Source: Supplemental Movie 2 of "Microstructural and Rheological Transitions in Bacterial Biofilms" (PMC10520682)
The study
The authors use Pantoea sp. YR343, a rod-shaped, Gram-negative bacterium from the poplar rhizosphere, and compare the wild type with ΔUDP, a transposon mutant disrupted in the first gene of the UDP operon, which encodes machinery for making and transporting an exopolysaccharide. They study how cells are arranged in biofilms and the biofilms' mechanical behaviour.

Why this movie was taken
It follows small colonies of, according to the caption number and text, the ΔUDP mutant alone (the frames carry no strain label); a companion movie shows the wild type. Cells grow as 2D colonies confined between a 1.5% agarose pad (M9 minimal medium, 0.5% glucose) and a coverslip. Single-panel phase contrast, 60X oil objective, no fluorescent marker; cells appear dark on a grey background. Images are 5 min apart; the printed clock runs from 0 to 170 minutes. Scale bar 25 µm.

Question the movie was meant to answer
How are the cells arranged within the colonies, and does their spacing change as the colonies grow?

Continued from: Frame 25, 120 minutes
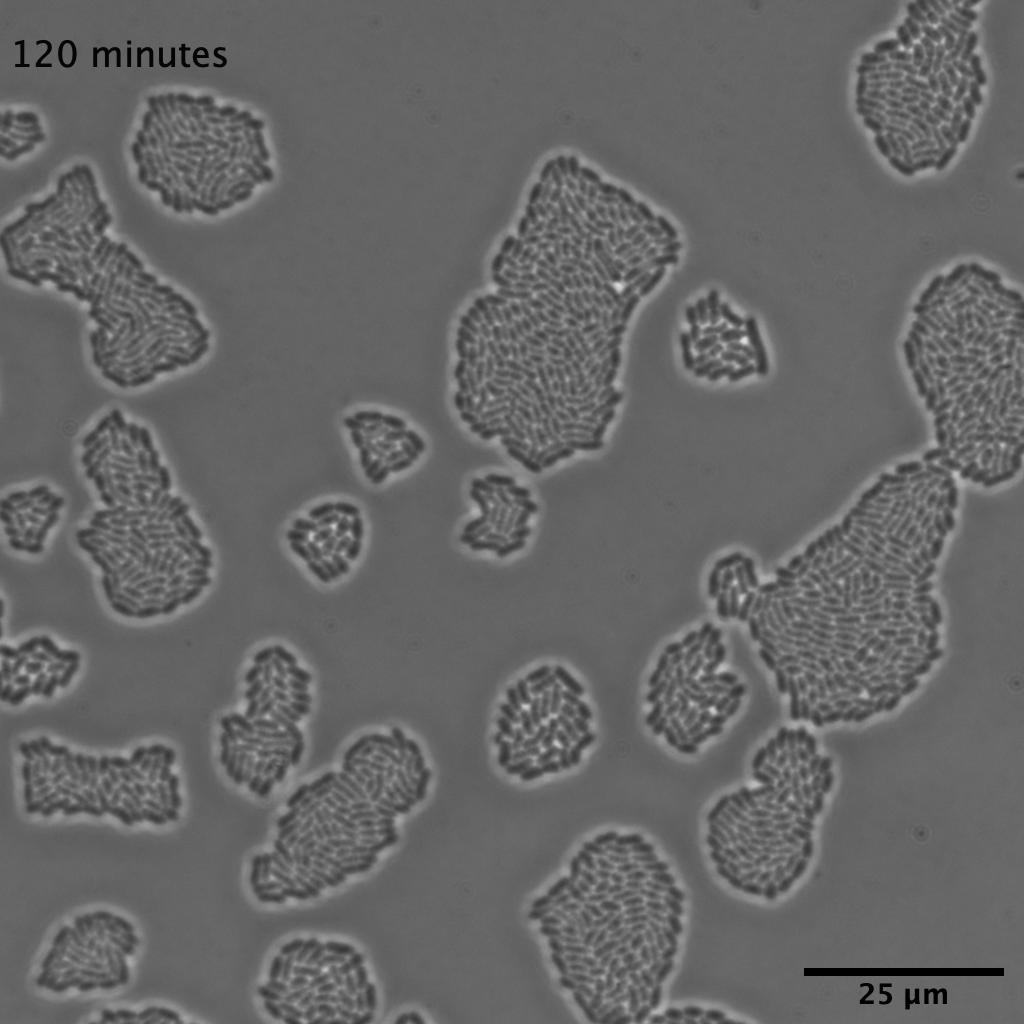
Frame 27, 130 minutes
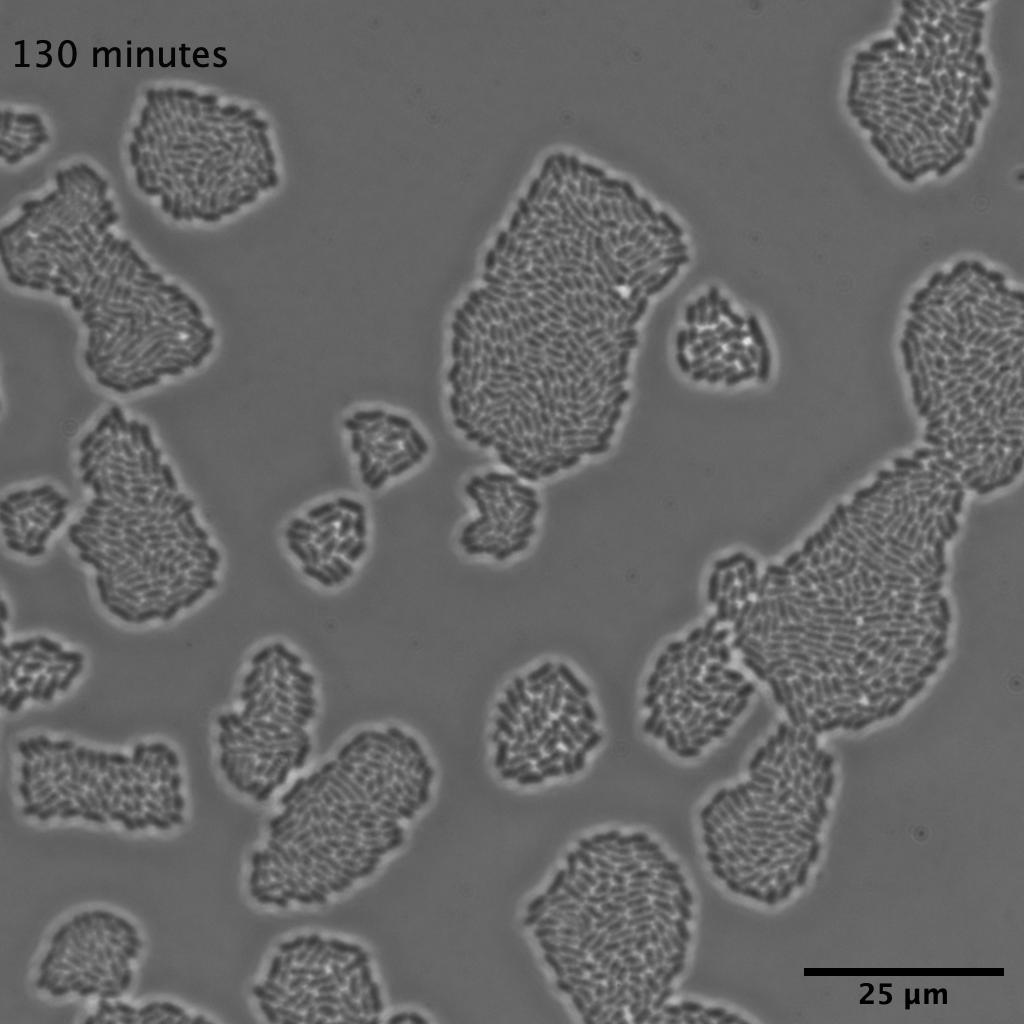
The separate colonies are linking into a connected network. The neck between the large right-hand colony and the right-edge colony was only a cell or so wide at 120 minutes and is several rods wide by 130. The colony below is joined more firmly too, and its notch has flattened. The large colony's left edge also advances around the small cluster, which scarcely moves, as if held by agarose friction. The neighbouring oval cluster fills its own cleft and reaches both, leaving bright pockets where the rounded edges meet and a narrowing cell-free wedge below.

Fused colonies continue to smooth: the lobed colony at lower centre is now a bean with only shallow notches. Yet the small C-shaped cluster keeps its notch as the central colony reaches it, so rounding is not simply a matter of time.

The upper central pocket persists and a few other bright points appear inside colonies, probably local packing defects. Flank spacing remains tight, with no cell-free layer at the well-joined seams.

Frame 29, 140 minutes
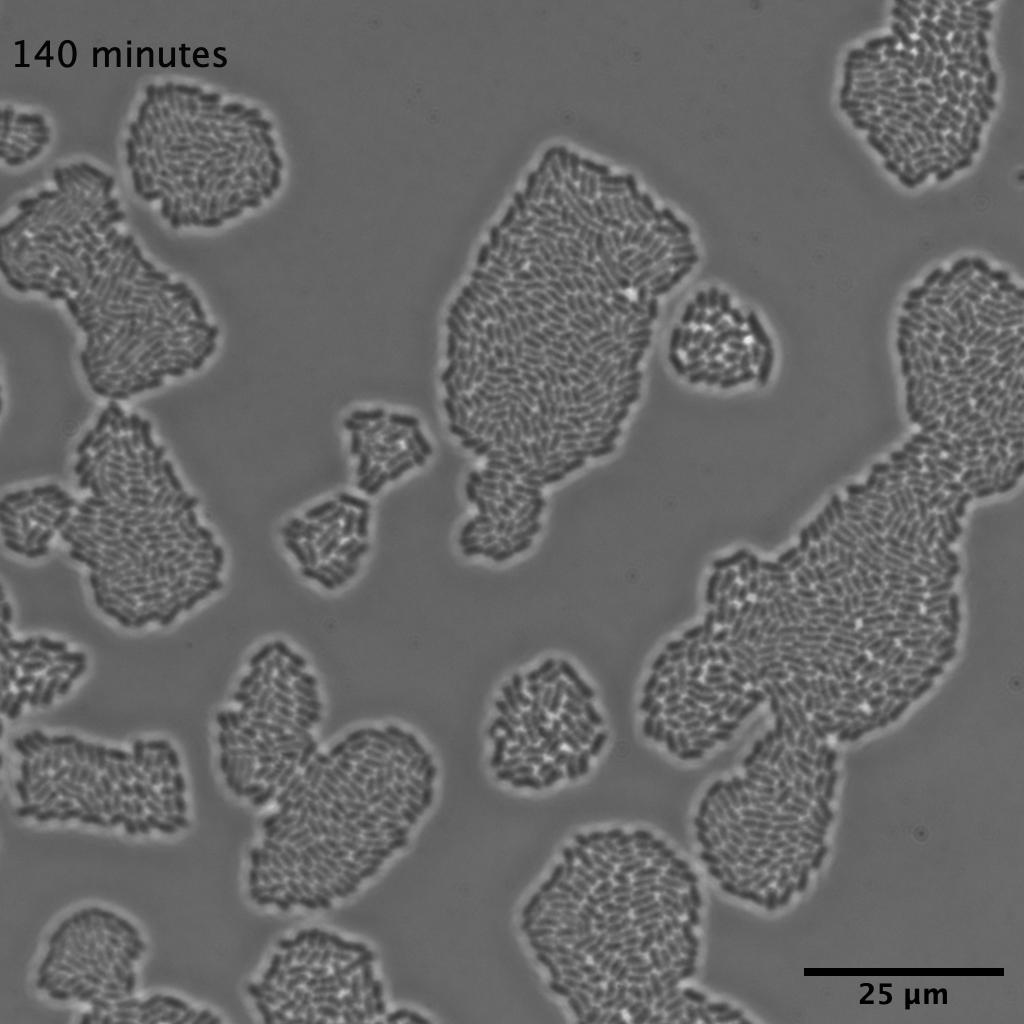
Fusion is now erasing the boundaries between colonies. The large right-hand colony was separated from the small cluster and the oval beside it by bright pockets at 130 minutes. Those pockets are mostly packed with rods by 135, and by 140 the seam is hard to trace. The oval's outer edge hardly moves, so the large colony probably closed the gap by growing into it, its aligned rods pushing along their long axes. Below, the wedge narrows to a slit. The neck to the right-edge colony broadens by about half.

The C-shaped cluster, which had kept its notch, now joins the central colony broadly and its notch becomes shallower. At lower left, the bean and its neighbour go from a bright gap to a continuous join by 140, while smaller colonies have only narrow contacts.

The small cluster right of the central colony keeps brighter gaps than its neighbours, so packing varies. The upper central pocket persists, and a few more bright points dot the large colony, probably misfits between differently oriented patches. Most flanks stay close, with no general widening.

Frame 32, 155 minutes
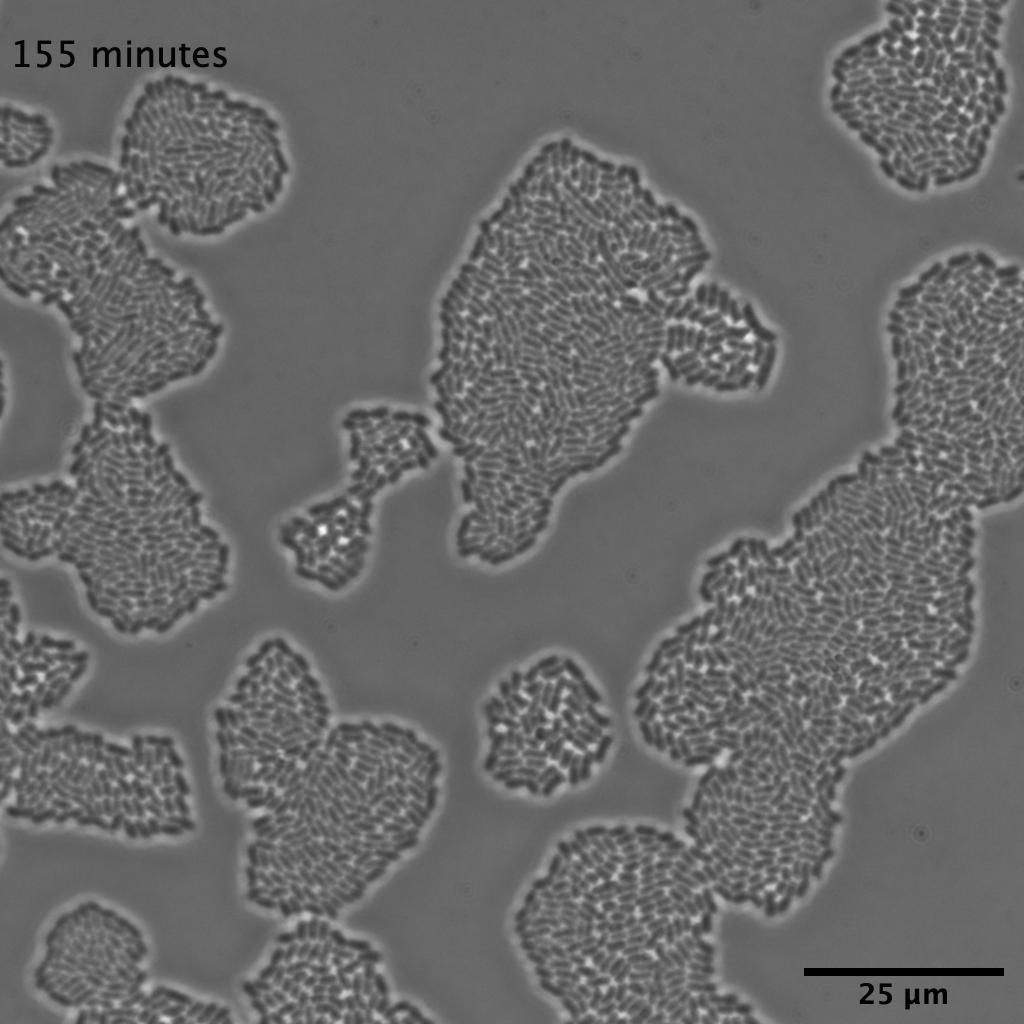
Growth is knitting the colonies into fewer, larger sheets, and seams close like a zipper. The slit between the oval lobe and the colony below it fills from its inner end outward, leaving one bright pocket at its mouth by 155 minutes. Cells already in contact on both sides probably advance the seam as they grow and push, with adhesion perhaps holding it shut.

The small cluster right of the central colony is bridged by 150 and broadly joined by 155, while its outer edge hardly moves. The central colony also touches the small cluster to its left. At upper left, the round colony meets its lobed neighbour, and the C-shaped cluster has nearly lost its notch.

Inside the largest colony a few crowded rods turn darker and sharply outlined by 155 minutes, whereas at 150 they hardly differ from their neighbours. They may be starting to tip or ride up under compression, though one time point cannot exclude a local focus or cell-health change.

One change runs against uniform tight packing: as the left-hand small pair's contact becomes a neck, gaps open inside the lower cluster without obvious enlargement. Cells drawn into the neck may have left voids, though tilting could contribute. Bright points are also more numerous in the large colonies, but most flanks remain close.

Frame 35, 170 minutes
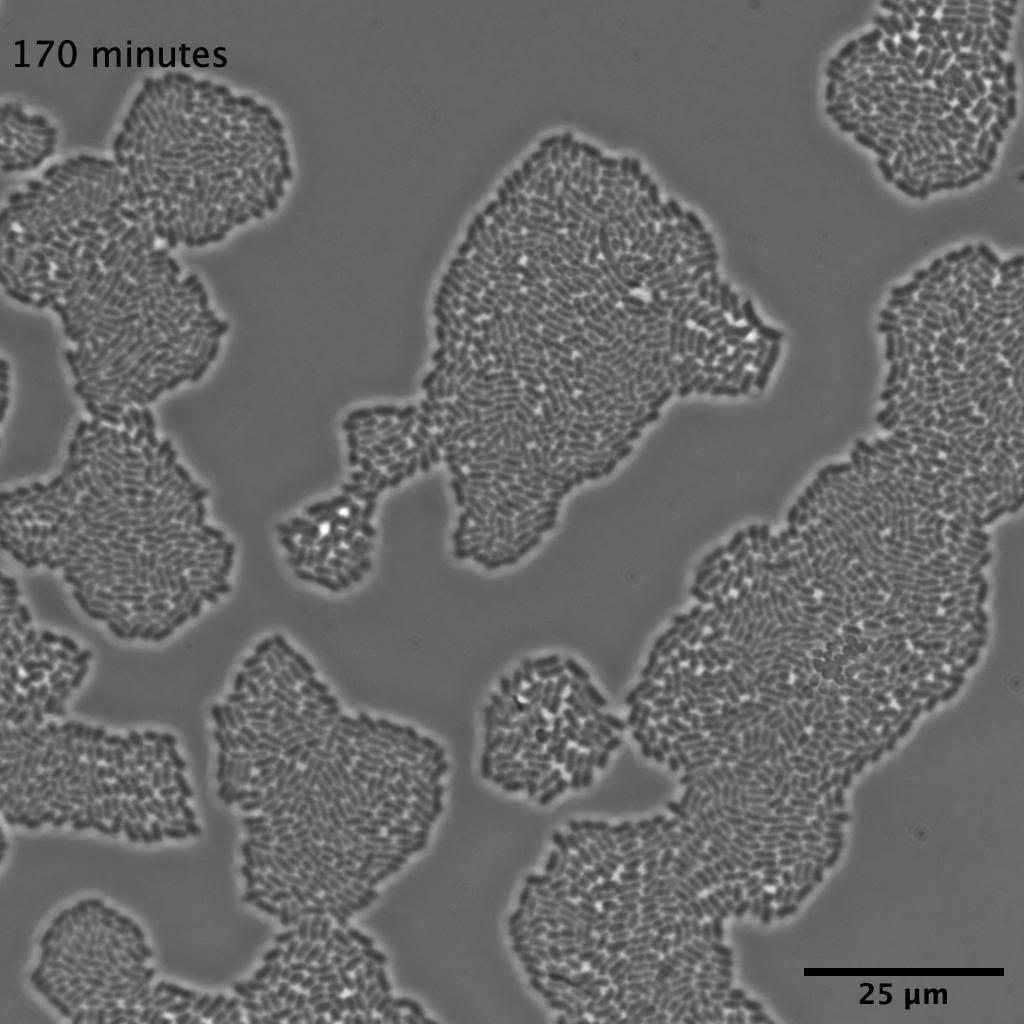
The largest colony is probably starting to break out of its single layer. The few dark, sharply outlined rods seen inside it at 155 minutes become a clear patch by 160 and spread further by 165 and 170. Interior cells cannot easily push the whole sheet outward against friction and adhesion, so compression probably tips some up or squeezes them over their neighbours; local lysis or focus differences are less likely for a patch that spreads this way. *E. coli* monolayers under agarose leave the plane in this way once growth forces overcome the squeezing from above (PMC4208374). This qualifies my opening expectation of purely sideways growth.

Sideways expansion has also slowed. A round colony at lower centre that stays isolated for most of the movie gained about 8-9% in area every five minutes until 120 minutes, but only about 5% between 140 and 160. Crowding, less glucose or oxygen, or cells leaving the plane could explain this.

Fusion continues meanwhile. The pocket at the slit's mouth shrinks by 160 and is gone by 165, the small cluster left of the central colony joins it through a broad neck, and the upper-left round colony widens its contact. The isolated round colony just reaches the large one.

At the end, most flanks are still close and the voids remain scattered, so this mutant's spacing shows no general increase with growth, consistent with little spacing polymer; the wild-type comparison must test that.

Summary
Growth, division and cell-to-cell contact build these colonies. Rods elongate, constrict at mid-cell and split, and daughters often fold flank to flank (clearest 5-25 minutes), so short chains become compact, nearly one-cell-thick rafts. Pushing by growing rods probably shears and buckles their rows into curved patches of shared orientation, evident by 105 minutes.

Neighbouring colonies meet from about 20-25 minutes. Their contacts widen into necks and notches fill, sometimes quickly (the right-hand bay at 70-75 minutes), but not faster than growth can supply cells in the two cases measured. Adhesion or agarose squeezing may steer those cells into the notches. After 120 minutes most colonies link into larger sheets whose seams become hard to trace, though scattered voids and looser small colonies remain. Area gain falls from about 8-9% per five minutes to about 5% in an isolated colony by 140-160 minutes. From 155 minutes a patch inside the largest colony turns into crowded dark shapes, probably rods tipping or overlapping under compression.

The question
The cells lie closely packed, mostly flank to flank, in locally aligned patches. The larger gaps sit at poles and patch borders. The distance between the midlines of flanking rods stays near one cell width, about 1.25 µm at 40-115 minutes and 1.3-1.4 µm from 120 to 170. Local voids do become more numerous after 120 minutes, especially in the small left-central cluster and the upper-right colony, although rising image contrast contributes.

In the companion movie with the same timing, presumably the wild type, the same measure rises from about 1.25 to 1.7 µm, and rods there visibly separate and point outward. The contrast fits the idea that UDP-dependent polymer pushes cells apart. Limits remain: the frames carry no strain label, each strain is one field, halos and focus shifts alter apparent gaps, the companion colonies blur as they grow, and the polymer itself is invisible.

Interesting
1. Colonies fuse and round like viscous droplets (70-85 and 110-120 minutes), and a short cell that does not grow is swung flank-on to its neighbours (50-80 minutes). Cohesion may persist even if UDP polymer is lost or altered: in earlier work the UDP transposon mutant formed less pellicle but more biofilm on vinyl (PMC8294551). I am fairly sure of the rounding but unsure whether growth alone drives it. Track cells to separate growth from displacement, vary agarose stiffness, and remove other surface adhesins.

2. The interior patch at 155-170 minutes may mark the start of a second layer, meaning compression has exceeded what the agarose can hold down. This is moderately likely; lysis or focus changes are alternatives. Confocal z-stacks with a membrane dye and a death stain would distinguish them. Agarose stiffness should shift the onset, but not simply in one direction: in *E. coli* the colony size at this transition peaks near 2.5% agarose (PMC4208374).

3. Packing differs between colonies in the same field: at 130-170 minutes several small ones have wider gaps than the large sheets. Lower internal pressure, slower growth, residual polymer or uneven agarose contact could explain this. The difference is visible, but its biological meaning is uncertain. Segment cells, relate gap area to colony size and growth rate, and stain matrix with lectins.

